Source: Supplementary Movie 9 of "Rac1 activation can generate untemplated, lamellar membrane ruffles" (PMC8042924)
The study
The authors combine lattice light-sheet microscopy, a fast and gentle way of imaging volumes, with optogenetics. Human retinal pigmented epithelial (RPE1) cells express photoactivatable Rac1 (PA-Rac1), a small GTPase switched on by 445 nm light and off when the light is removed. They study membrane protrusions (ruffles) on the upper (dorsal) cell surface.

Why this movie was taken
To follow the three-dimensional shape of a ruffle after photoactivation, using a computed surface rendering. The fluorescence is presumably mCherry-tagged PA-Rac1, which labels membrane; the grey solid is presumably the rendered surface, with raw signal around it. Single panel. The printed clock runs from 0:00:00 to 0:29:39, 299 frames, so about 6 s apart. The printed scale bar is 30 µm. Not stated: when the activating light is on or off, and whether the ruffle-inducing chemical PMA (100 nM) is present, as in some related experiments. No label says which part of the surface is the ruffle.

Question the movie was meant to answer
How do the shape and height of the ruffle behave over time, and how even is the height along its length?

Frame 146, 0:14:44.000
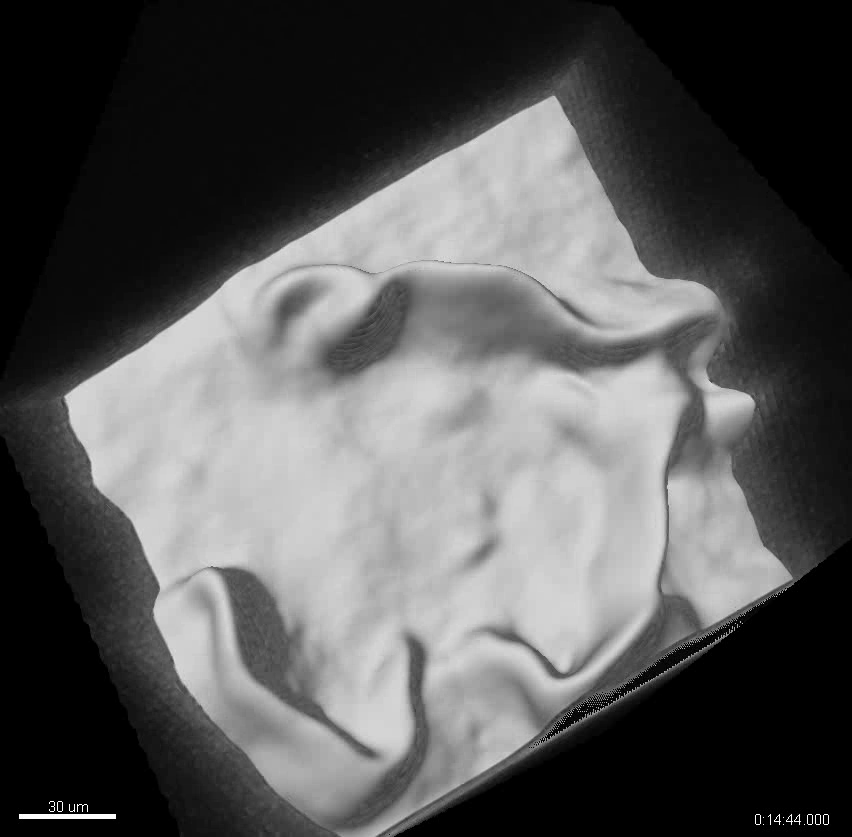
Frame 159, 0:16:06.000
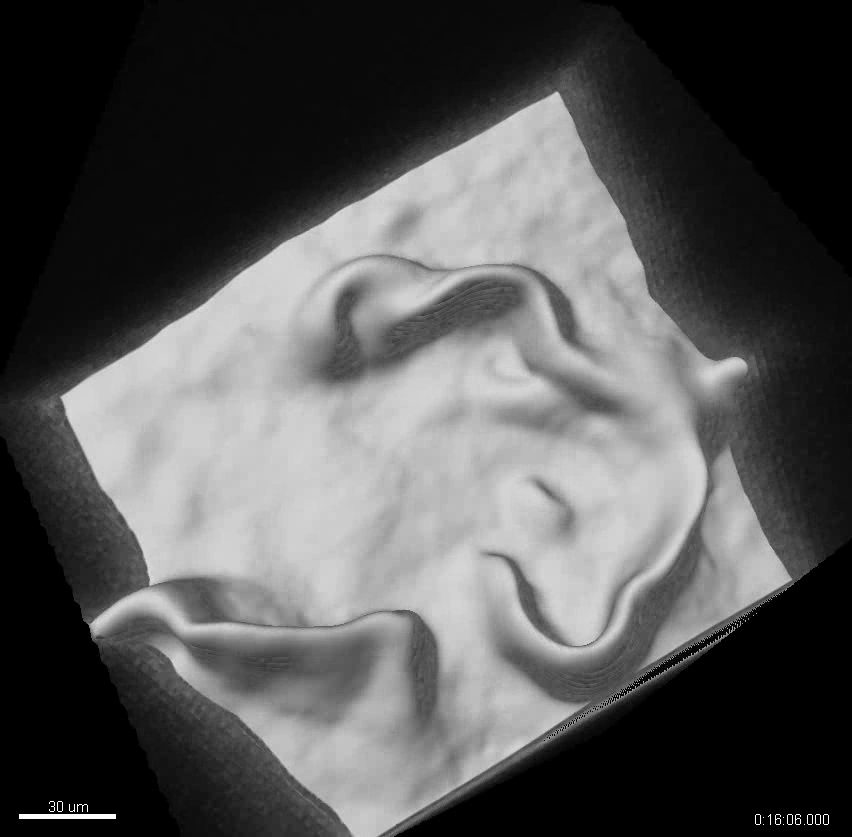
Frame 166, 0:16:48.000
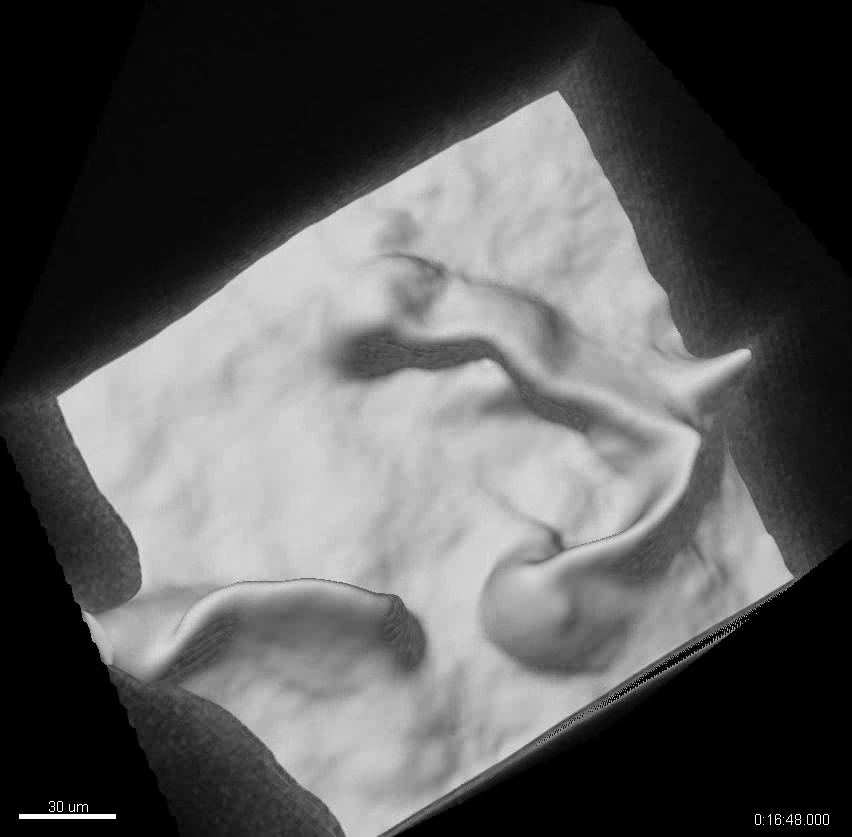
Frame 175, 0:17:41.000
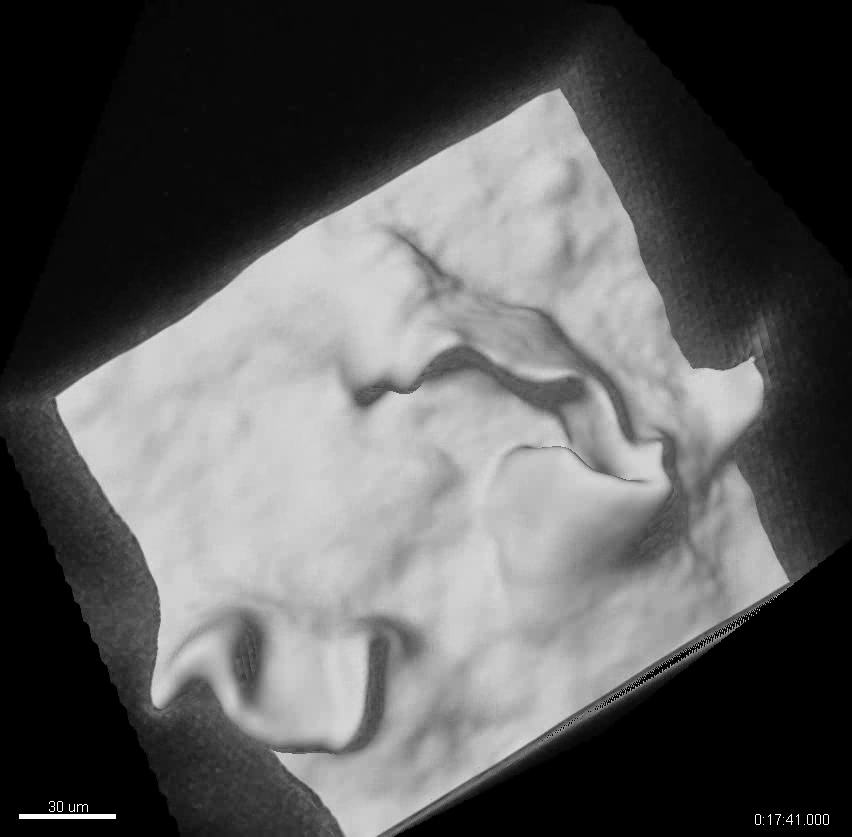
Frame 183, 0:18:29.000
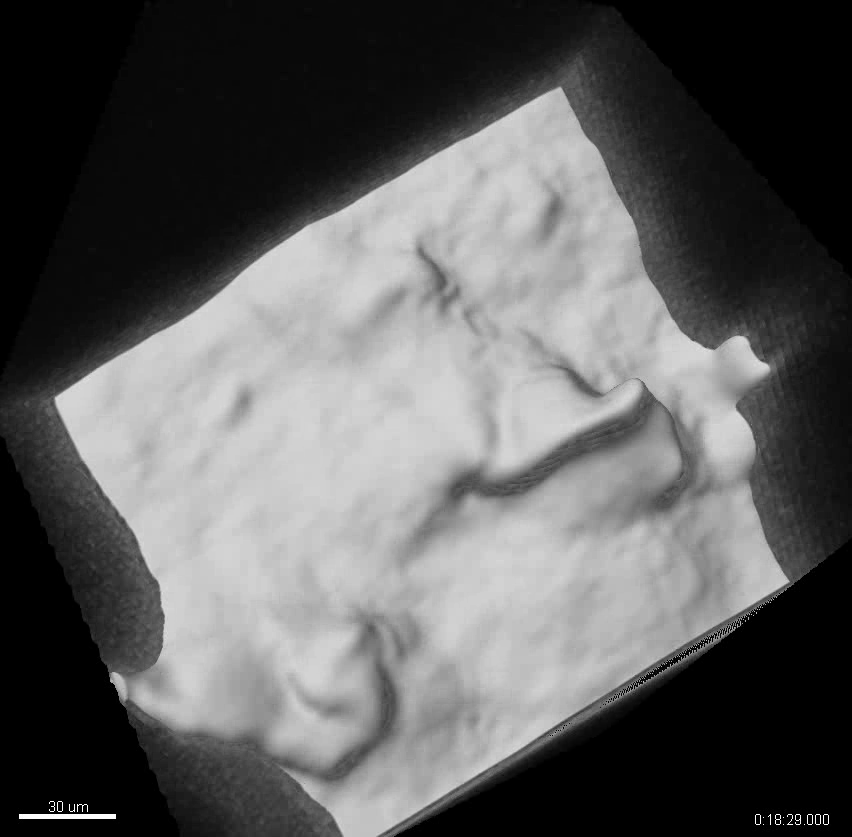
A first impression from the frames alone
The crest swings from side to side while a rough strip at its foot stays almost in place, as if a tall sheet flops about a fixed root. Seen: at frames 139-146 the steep face looks toward the cell centre. By frames 159-166 the crest has crossed over and the shaded face looks toward the lower margin. By frames 171-175 the middle has swung back into a deep outward pocket. A rough, rubble-like strip at the inner foot (frame 154) remains as a faint step behind the wall at frames 159-162 and again behind the pocket at frames 171-179, having moved far less than the crest. Inference: the base is anchored and a flexible sheet changes the side it leans toward, perhaps by a snap-through when its edge is longer than its root. If so, crest tracking would badly overestimate actin front speed, and the swing distance would give a minimum sheet height. Rival: a base that does migrate, with the surface fit leaving a ghost step behind.

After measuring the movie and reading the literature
One membrane ruffle swings in and out
In a computed 3D surface of one light-activated human cell, the free edge of one membrane ruffle swings inward and back out within about three minutes while the edge of its inner foot shifts much less, but the outer side of the wall moves with it, so an anchored base is not shown.

The test that would settle this, raw cross-sections through the wall, cannot be run here. The nearest available substitute went against a fixed root: the lower edge of the wall's outer face moved inward with 60-78% of the crest's travel, and back, in 3 of 3 columns. It is a shading edge, so it does not prove that the base migrated, but the claim of an anchored base must be withdrawn.

What is seen is one ruffle making one in-out swing. The crest moves inward until about frame 165 and outward again by frames 174-179, in 4 of 4 columns. The view is stable and there is no splice. The hard occluding edge changes from the upper to the lower side of the crest, which points to a change in lean and not only in height. The return is 1.3-2.4 times faster than the inward stroke, and gradual, so a snap-through is not supported.

The inner edge of the foot moves little: 37 px at x=250 over the swing, against about 91-111 px for the crest there. The rough strip itself is weaker evidence than the first reader thought. Texture on the left is high before the swing and near background after it; on the right it is at background before and raised after. It was not followed as one lasting patch. The inner edge also shifts outward after about frame 182.

The printed 30 um bar disagrees with the 4 um bar on Fig 4g, which shows the same rendering. By landmarks the swing is nearer 4 um, and half of that is near the 1-2.25 um ruffle heights in Fig 3i. Crest speeds then become about 1-4 um per minute, an ordinary range for ruffles by general knowledge.

I put about 50% on a sheet that changes its lean while its base also moves, and 35% on a base that migrates with leftover rubble. Movie 10's fluorescence shows whole bands travelling inward, and in Movie 9 the upper ruffle's rubble outlives its wall. The swing repeated in 0 of 3 other movies, one of which was barely sampled. Cause and mechanism are untested.

The paper prints this rendering and reports folding, buckling and recoil, and a review says ruffles fold or wave backward. What is left as new is one measured in-out path.

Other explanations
1. The base migrates in and out with the crest and the rubble is residual membrane or a surface-fit remnant: about 35%. For: outer foot follows the crest; left and right rubble appear at different times; Movie 10 bands travel whole; rubble outlives the upper ruffle's wall in Movie 9 to about f186-190. Against: small inner-edge movement; occluding-side flip.
2. Height change seen obliquely, as the sole cause: about 10%. For: camera tilt unknown. Against: the occluding-side flip is hard to get from height alone.
3. Rendering, drift or splice artefact: about 5%. For: smoothed computed surface; small step at f164-165 near the turn. Against: continuous paths in four columns and a stable view.

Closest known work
Nearest opened: PMC8042924 (source): ruffles fold over, buckle and recoil, same movie; left as new is only one measured in-out crest path.
PMC11507850 (review, passages opened): linear ruffles fold or crease backward and sometimes wave toward the cell centre. Differs: no return outward or tracked foot in the passages read.
PMC8355319 (passages opened): lattice light-sheet isosurfaces of macrophage ruffles, including tidal-wave-like forms. Differs: no two-way swing in the passages read.
PMC5614560 (listing only): lamellar protrusions of neutrophil-like cells in 3D.
PMC5481797 (listing only): dorsal ruffles as actin fronts that expand and contract, so reversal with a moving base is already described.

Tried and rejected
Unseeded crest tracking lost the ridge and was replaced by seeded tracking. The outer-foot script crashed and was redone. A match of this ruffle in Movie 8 fluorescence could not be established. Tracking of the upper ruffle's rubble was inconsistent at row 310 and late in row 330, so it is used only by eye. The second sweep was tracked poorly and is not counted. Camera tilt was not measured. The tool budget was spent before this revision, so no new test was run; it re-reads existing results and corrects the speed ratio, the outer-foot range and the claim that one strip persists.

